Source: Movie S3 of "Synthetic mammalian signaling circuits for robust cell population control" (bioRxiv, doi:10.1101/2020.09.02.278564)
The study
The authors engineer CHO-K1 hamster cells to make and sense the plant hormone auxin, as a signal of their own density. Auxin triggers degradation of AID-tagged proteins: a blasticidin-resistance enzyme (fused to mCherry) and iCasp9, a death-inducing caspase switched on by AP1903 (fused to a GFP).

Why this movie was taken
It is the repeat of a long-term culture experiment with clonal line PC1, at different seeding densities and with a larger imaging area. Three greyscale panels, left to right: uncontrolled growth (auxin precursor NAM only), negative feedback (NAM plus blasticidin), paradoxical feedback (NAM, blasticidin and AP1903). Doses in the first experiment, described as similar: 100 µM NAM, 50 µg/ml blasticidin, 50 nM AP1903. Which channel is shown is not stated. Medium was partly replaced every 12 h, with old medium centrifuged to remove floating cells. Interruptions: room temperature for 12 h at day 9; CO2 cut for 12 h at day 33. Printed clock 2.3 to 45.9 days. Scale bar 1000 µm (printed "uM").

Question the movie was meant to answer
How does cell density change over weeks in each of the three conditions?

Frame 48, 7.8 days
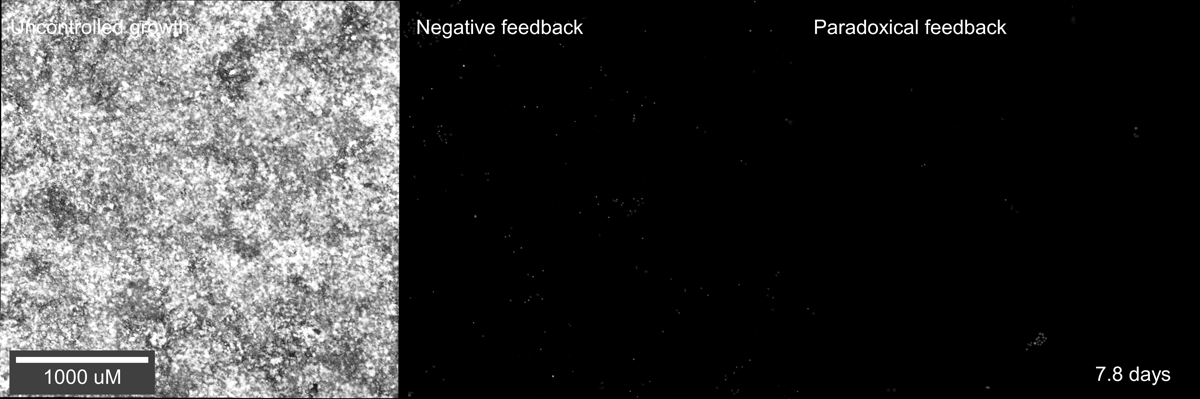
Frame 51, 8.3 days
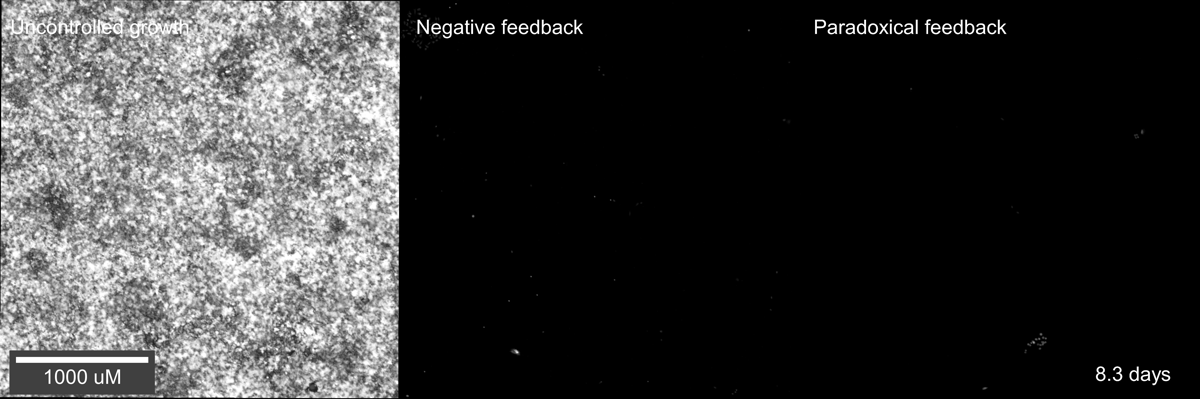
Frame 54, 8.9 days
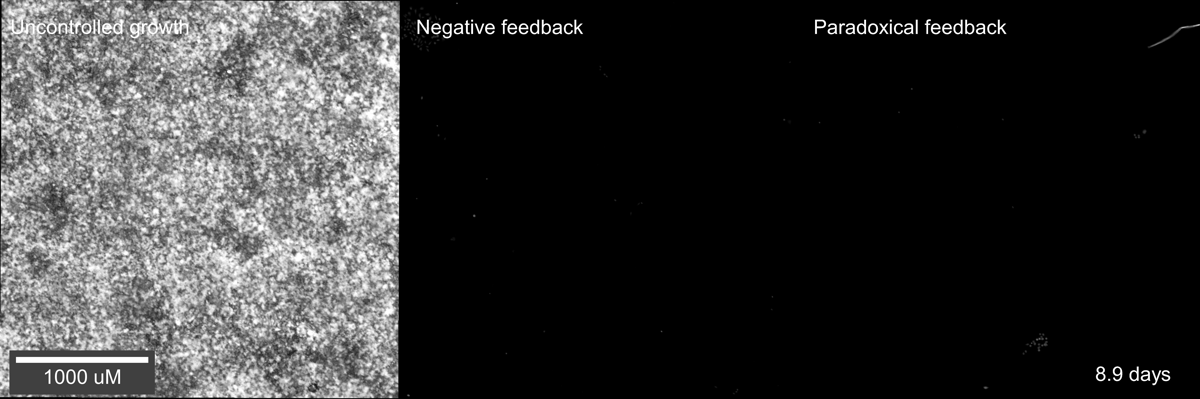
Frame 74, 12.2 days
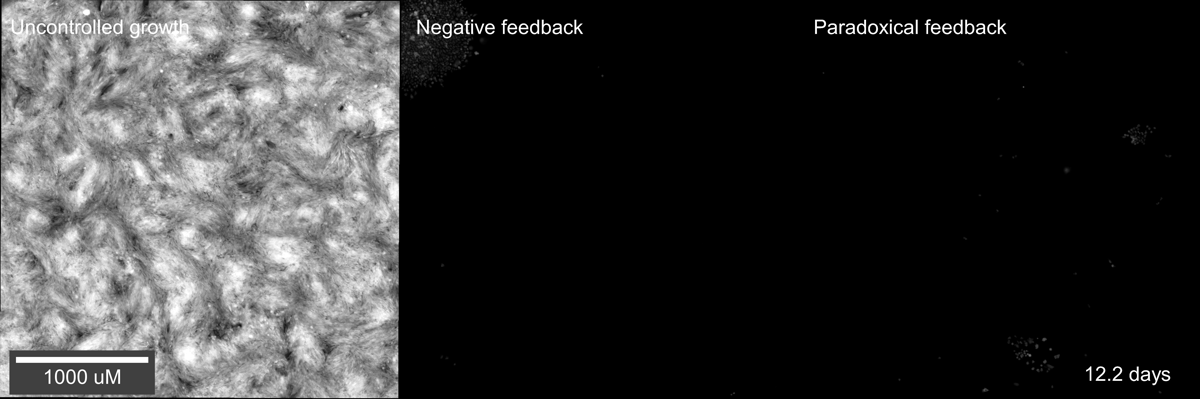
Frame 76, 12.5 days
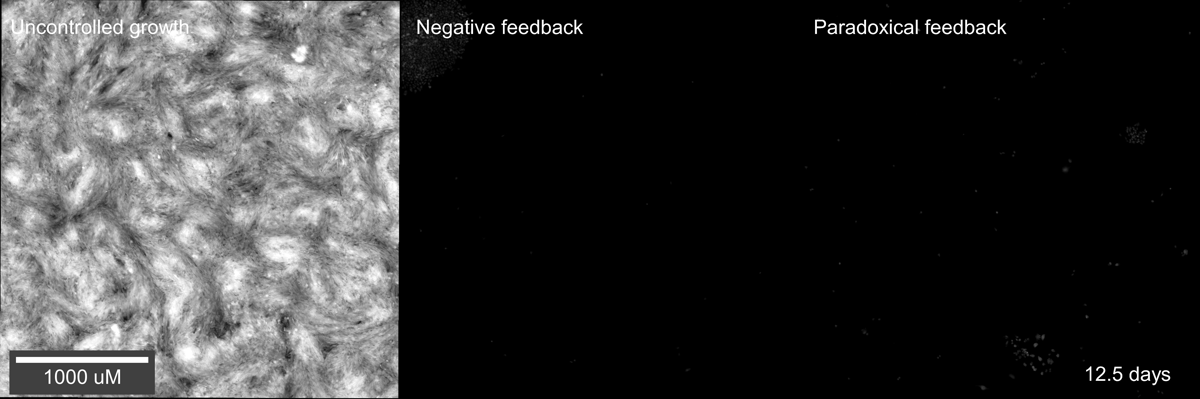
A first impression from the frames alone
Both near-empty cultures are reseeded at about the same time, raising possible carry-over from another culture. Seen: isolated cells appear across previously empty ground, first in the paradoxical field (11.9 days) and then in both fields (12.4 days), in steps close to the 12 h medium-change interval. A bright clump is present on the NAM-only tissue at 12.5 days but not at 12.2, so loose material may have been moving there too. These settlers later form most of the second growth phase. Inference: each well may reseed itself from colonies outside the field, but synchronous arrival could also mean cells carried between conditions during handling. Settlers from an unselected culture would reset the experiment and change what 'escape' and 'recovery' mean.

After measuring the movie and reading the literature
Nearly empty cultures gain new cells in bursts
In this movie's two drug-treated wells, cells dropped onto bare ground after the crash in bursts about 12 hours apart (351 of 360 arrivals in 10 of 26 frames), matching disturbances in the untreated well that look like medium changes; which well the cells came from was not tested.

The source of the settlers could not be tested: no barcode, no plated medium, and no log of medium changes. What follows is about timing in two wells of one movie, with a small repeat in a second.

When the controlled cultures crash, little is left in view: one colony cut by the corner of the negative field and two small ones in the paradoxical field. Then cells appear on bare ground. Counting spots with no neighbour within about 110 um one frame earlier, 351 of 360 arrivals from frame 69 to 94 fall in 10 of 26 frames, mostly 12 h apart; among bright arrivals it is 214 of 218. I chose those frames from the counts, so I looked for an outside marker. The NAM-only panel changes more at these frames than at others (p = 0.0005), which points to handling. The arrivals flatten, divide and are still linked 36 h later far above chance. The bright NAM-only clump lands in frame 75, with arrivals in both wells. The negative well is clear at frames 75-76; its later bursts are mostly dim cells and may include unmasking.

A shared handling clock makes all wells receive cells at the same hours, so synchrony is not evidence of a shared source. Against a plate-wide transfer, other wells in Figure S5A recover days apart, and cells in the two wells keep different brightness. But several measurements go against the same-well reading: onset is abrupt in the paradoxical well, the negative well gains nothing at frame 72 despite its larger colony, its settlers do not match that colony in brightness, and arrivals per resident cell are far higher than in early growth. I put same-well resettlement at 65% and carry-over at about 25%.

Repeats are thin. In Movie S1, 4 bright objects land at 3 steps 11 h apart, and one pair multiplies; my larger automatic count there was debris and is withdrawn. Movie S2 is inconclusive because the field jumps.

The paper mentions floating cells, spins them out for this movie, and plots the recovery, but the passages and figures I read do not mention resettlement. Detached cells can respread, so this is a new case of an ordinary process. Consequence, for this field only: at frame 97, 853 of 1,068 negative-field spots lie away from the resident colony, so a colony in view need not be the ancestor of the regrowth. The authors' case for escape rests on later tests of auxin response and is not overturned.

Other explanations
1. Carry-over from another well. For: onset within 12 h in two wells, NAM-only clump in frame 75, abrupt onset, zero N arrivals at frame 72, old medium leaves the wells for spinning. Against: staggered recovery of other wells, asynchronous S2, lasting brightness difference (weak). Needed test, barcodes, cannot be run. About 25%.
2. Cells already present but too dim. For: display clips to black; N82, N88 and N94 arrivals are mostly dim. Against: 214 of 218 bright arrivals are also on pulse frames; places were black before. Could explain part of late N pulses, not P or N75. About 5% for the main effect.
3. Crawling from visible colonies: arrivals lie far off, with no trail and almost none between pulses. About 1%.
4. Stage shift or splice: at most 3 px against 15 px. About 1% here; it did spoil my S2 counts.
5. Debris: 13/18, 14/22, 12/14, 35/36 still linked at 36 h against chance 0.1-0.5, and they divide. About 1% here; it did spoil my S1 count.
Remaining few per cent: unknown handling change.

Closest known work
Nearest opened: source preprint 10.1101/2020.09.02.278564; it knows floating cells and medium-change artefacts, and plots the recovery. Left as new: the count of arrivals and their timing during recovery.
PMC10165398 (passages): detached HeLa cells stay viable and respread; same principle, enzyme-induced, no dish recolonisation.
PMC6814789 (passages): stem-cell colony clonality and merging; no medium-change reseeding.
PMC3103581 (passages): CHO mitotic cells; nothing on reattachment in the parts read.
PMC8909281 (abstract only): mitotic shake-off.
Satellite colonies from detached cells are bench knowledge from memory; searches 21-24, 29-31 and 37 found no paper on it. Absence from these searches is weak evidence.

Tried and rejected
S2 phase counts: confounded by field jumps; a check crashed; registered rerun inconclusive. S1 automatic count: mostly debris. Early-growth arrivals in Movie S3 as a control: small counts on frames 9, 15, 19, 21, 24 but crowding made them impossible to verify by eye, so they are not used as support. Pairs at landing as a sign of shed dividing cells: no excess in the first pulses (P72, P75, N75). N colony versus settlers as two genotypes: brightness differs about 2-fold, but not at 0-2 neighbours in frames 80 and 96 (22 v 24; 23.5 v 21), and crowding confounds it. 203 of 206 and 9 of 23 frames in my first draft are replaced by the two-well count of a check.

